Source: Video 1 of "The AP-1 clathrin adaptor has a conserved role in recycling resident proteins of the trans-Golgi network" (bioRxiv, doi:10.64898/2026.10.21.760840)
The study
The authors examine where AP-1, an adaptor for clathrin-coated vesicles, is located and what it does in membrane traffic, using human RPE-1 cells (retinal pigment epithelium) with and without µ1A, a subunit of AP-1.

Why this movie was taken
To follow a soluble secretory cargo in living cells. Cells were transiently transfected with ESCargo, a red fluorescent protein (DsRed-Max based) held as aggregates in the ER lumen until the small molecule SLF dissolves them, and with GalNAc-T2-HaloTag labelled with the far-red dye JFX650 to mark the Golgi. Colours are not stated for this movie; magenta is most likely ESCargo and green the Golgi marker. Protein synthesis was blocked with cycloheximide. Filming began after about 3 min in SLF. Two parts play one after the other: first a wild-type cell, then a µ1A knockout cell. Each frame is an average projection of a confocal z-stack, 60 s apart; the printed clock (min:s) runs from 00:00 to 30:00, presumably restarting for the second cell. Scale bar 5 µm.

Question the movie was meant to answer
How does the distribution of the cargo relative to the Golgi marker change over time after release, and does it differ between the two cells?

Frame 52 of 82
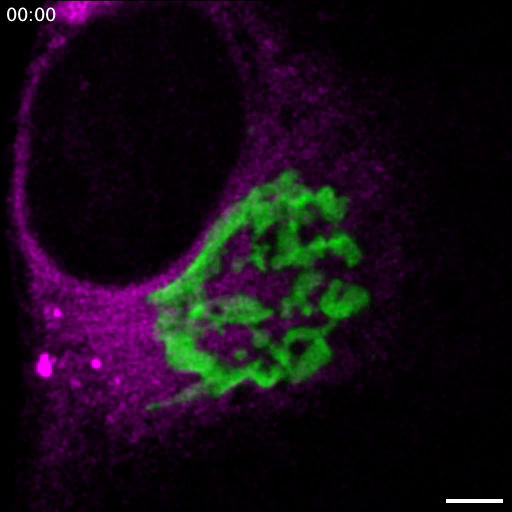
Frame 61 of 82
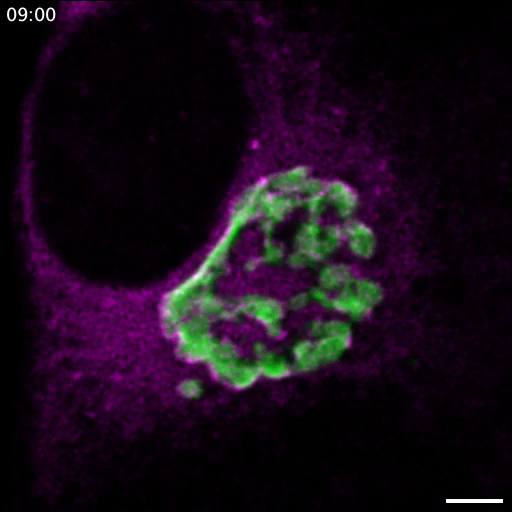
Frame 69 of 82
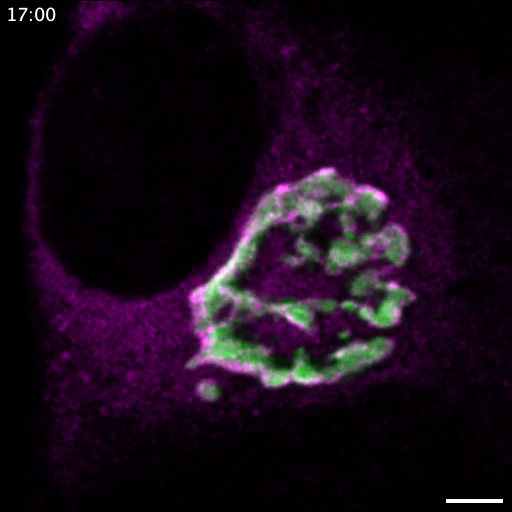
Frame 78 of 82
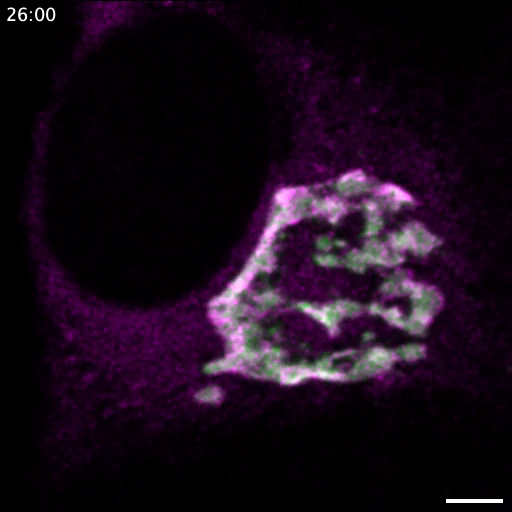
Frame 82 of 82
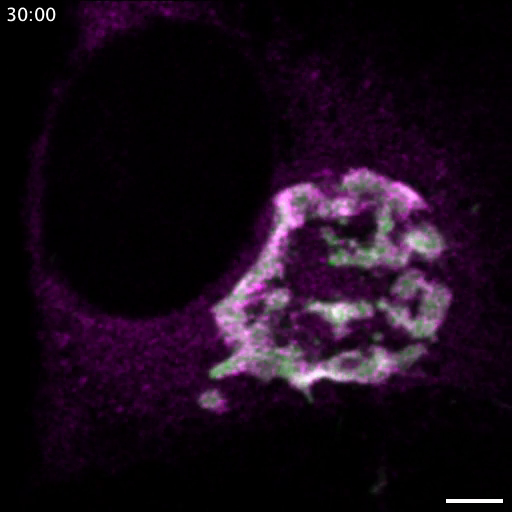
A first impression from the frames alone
Late burst of long GalNAc-T2 tubules from a Golgi lacking µ1A, with probable breakage. Seen: a thin projection leaves the upper corner at 27:00. At 28:00-29:00 (recorded in my notes) long threads radiate from several sides; the clearest is almost 9 µm long, with a terminal bulb and faint cargo. At 30:00 a lower-edge projection and a distant enzyme-bearing fragment remain. Known: GalNAc-T2 is normally a Golgi resident, and AP-1 is found on Golgi-derived tubular carriers. Inference: AP-1 is not needed to make these tubules, and without it resident enzyme may not be removed or retrieved from them. They appear only once the ribbon is nearly full, so cargo load could also trigger them. A faint enzyme thread in the wild-type cell, and the brighter enzyme signal here, limit confidence.

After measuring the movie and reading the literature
Faint Golgi-enzyme threads in a cell lacking AP-1
In 1 of 4 filmed cells lacking the sorting adaptor AP-1, faint threads carrying a Golgi enzyme became more frequent in the last minutes; one also appeared at 12 minutes, an enzyme fragment appears in the normal cell too, and these movies do not show that losing AP-1 is the cause.

What these files cannot give comes first: there is no rescue, no expression matching, no fast imaging and few cells, so the role of AP-1 is untested. The available cross-check went against it: the burst occurs in 1 of 4 knockout cells, and in Videos 2 and 4 a noisy thread detector finds 7 events in knockout and 11 in wild type, against 11 and 2 in Video 1.

What is seen is real. In the Video 1 knockout cell, thin GalNAc-T2 threads extend from the Golgi ribbon in the last frames. The clearest, at 29:00, is 8.2-8.4 µm as traced, ends in a bulb, and carries enzyme at about 4% and cargo at about 2% of their Golgi means, well above parallel controls. A minute later a fragment with both lies near the bulb's position. That single event fits breakage, but sixty-second sampling cannot show it.

The burst is not purely late. An attached curved thread of about 6 µm is plain at 12:00, when Golgi cargo was roughly 60% of its final level, so a nearly full Golgi is not required. Peripheral thread-like signal rises unevenly from about 20:00 to its maximum at 28:00-30:00, with steady focus and enzyme signal. The wild-type cell has a detached enzyme rod at 19:00 and a faint tuft near the end, but no comparable rise.

Among the other knockout cells, one shows two brief enzyme threads. That cell also has TfR tubules of about 28-30 µm as traced, with cargo at 27% of the Golgi mean but enzyme at only 0.3-0.6%. In that cell, losing AP-1 does not flood cargo tubules with resident enzyme. The first reader's idea that enzyme is not removed from tubules is therefore unsupported; cargo differs between the movies, so it is not excluded for ESCargo.

The paper reports cargo tubules as common in knockout and rare in wild-type cells, with cargo-only pictures in Fig. 1F. Earlier papers report long tubules without AP-1 and suggest a fission or detachment defect. Detaching GALNT2 tubules are known in HeLa cells after Src activation. That tubules can form without AP-1 is thus supported and known. What remains new is small: GalNAc-T2 threads in 2 of 4 AP-1-deficient cells.

I favour low-rate enzyme tubulation that happened to be frequent in one cell (about 65%), over a true AP-1 effect (about 20%). Signals of a few grey levels, video compression and projection of moving tubules limit everything. Counting enzyme-positive and cargo-positive tubules separately, in many expression-matched and rescued cells, would decide it.

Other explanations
1. AP-1 loss raises enzyme-bearing Golgi tubules as part of the known tubulation: about 20%. For: paper and earlier work report tubules in KO cells; Video 1 contrast. Against: burst in only 1 of 4 KO cells, and the other scorable pairs do not go the same way.
2. AP-1 loss specifically lets resident enzyme enter or stay in secretory cargo tubules: about 8%. For: the bottom thread contains both; a Video 4 KO thread at 17:00 shows enzyme 3.5% with cargo 25%, though its controls reach 6.7 levels in green and 12 in red. Against: Video 4 KO TfR tubules have enzyme 0.3-0.6% vs cargo 27% of Golgi mean; a Video 4 KO enzyme fragment at 20:00 has 13% enzyme and no cargo above its noisy controls.
3. Image artefact: under 5% for existence (bulb and fragment in both channels, flat controls). Shape is less safe: several threads run almost exactly vertical, Video 4 shows right-angled faint lines, suggesting codec shaping, and one moving tubule may be projected twice.
Contributors not separable here: imaging stress, cycloheximide, Golgi drift (centroid about 57 px = 5 µm from f60 to f82), GalNAc-T2 overexpression, cargo load. A near-full Golgi is not required: at 12:00 Golgi cargo was roughly 60% of final.
Breakage: fragment near the old bulb fits scission (1 event); at 60 s spacing retraction or an unrelated fragment fits too.

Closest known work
Nearest for AP-1 loss: PMC11567898 (Stockhammer 2024, opened): AP1µA KO HeLa cells form long aberrant ARF1/Rab11-positive tubules near the TGN retaining TfR and TNF cargo; fission defect suggested. Same: long tubules without AP-1. Differs: no resident enzyme in tubules in the passages read.
Nearest for the enzyme: PMC8727025 (eLife 2021, opened): GALNT2-GFP tubules leave the HeLa Golgi after Src activation or PDGF and often detach; GALT is not seen in them. Differs: trigger, and AP-1 was not removed.
PMC13408501 (2026 Nat Commun, opened; apparently the cited Takiguchi paper, author not verified): long GPI-AP tubules in AP-1-deficient cells, some joined to the TGN; AP-1 suggested to act in scission.
PMC4213061, PMC4530959 (not opened; search abstracts only): tubules containing resident enzymes at 15°C, and Golgi-to-ER tubules.
Left as new: only that GalNAc-T2 threads occur in an AP-1-deficient cell (2 of 4 filmed).

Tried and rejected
Focus or gain change as cause of the late rise: sharpness and summed green steady. Summed-channel tracking: rejected because noise selection gave cargo of 10.5 on a blank cytoplasm line; redone on one channel with controls. Enzyme/cargo ratios over ER: not used, controls vary by several levels. Stub and right-rod traces: contaminated. Testing Fig. 1F ESCargo tubules for enzyme in Video 2: uninformative; cargo is about 0-0.4 on the same paths, while one path has enzyme about 2 vs 0.5-0.7 in its ring, with no cargo reference to interpret it. Automatic counts: noisy, not taken as proof either way; they do not show more threads in KO outside Video 1.

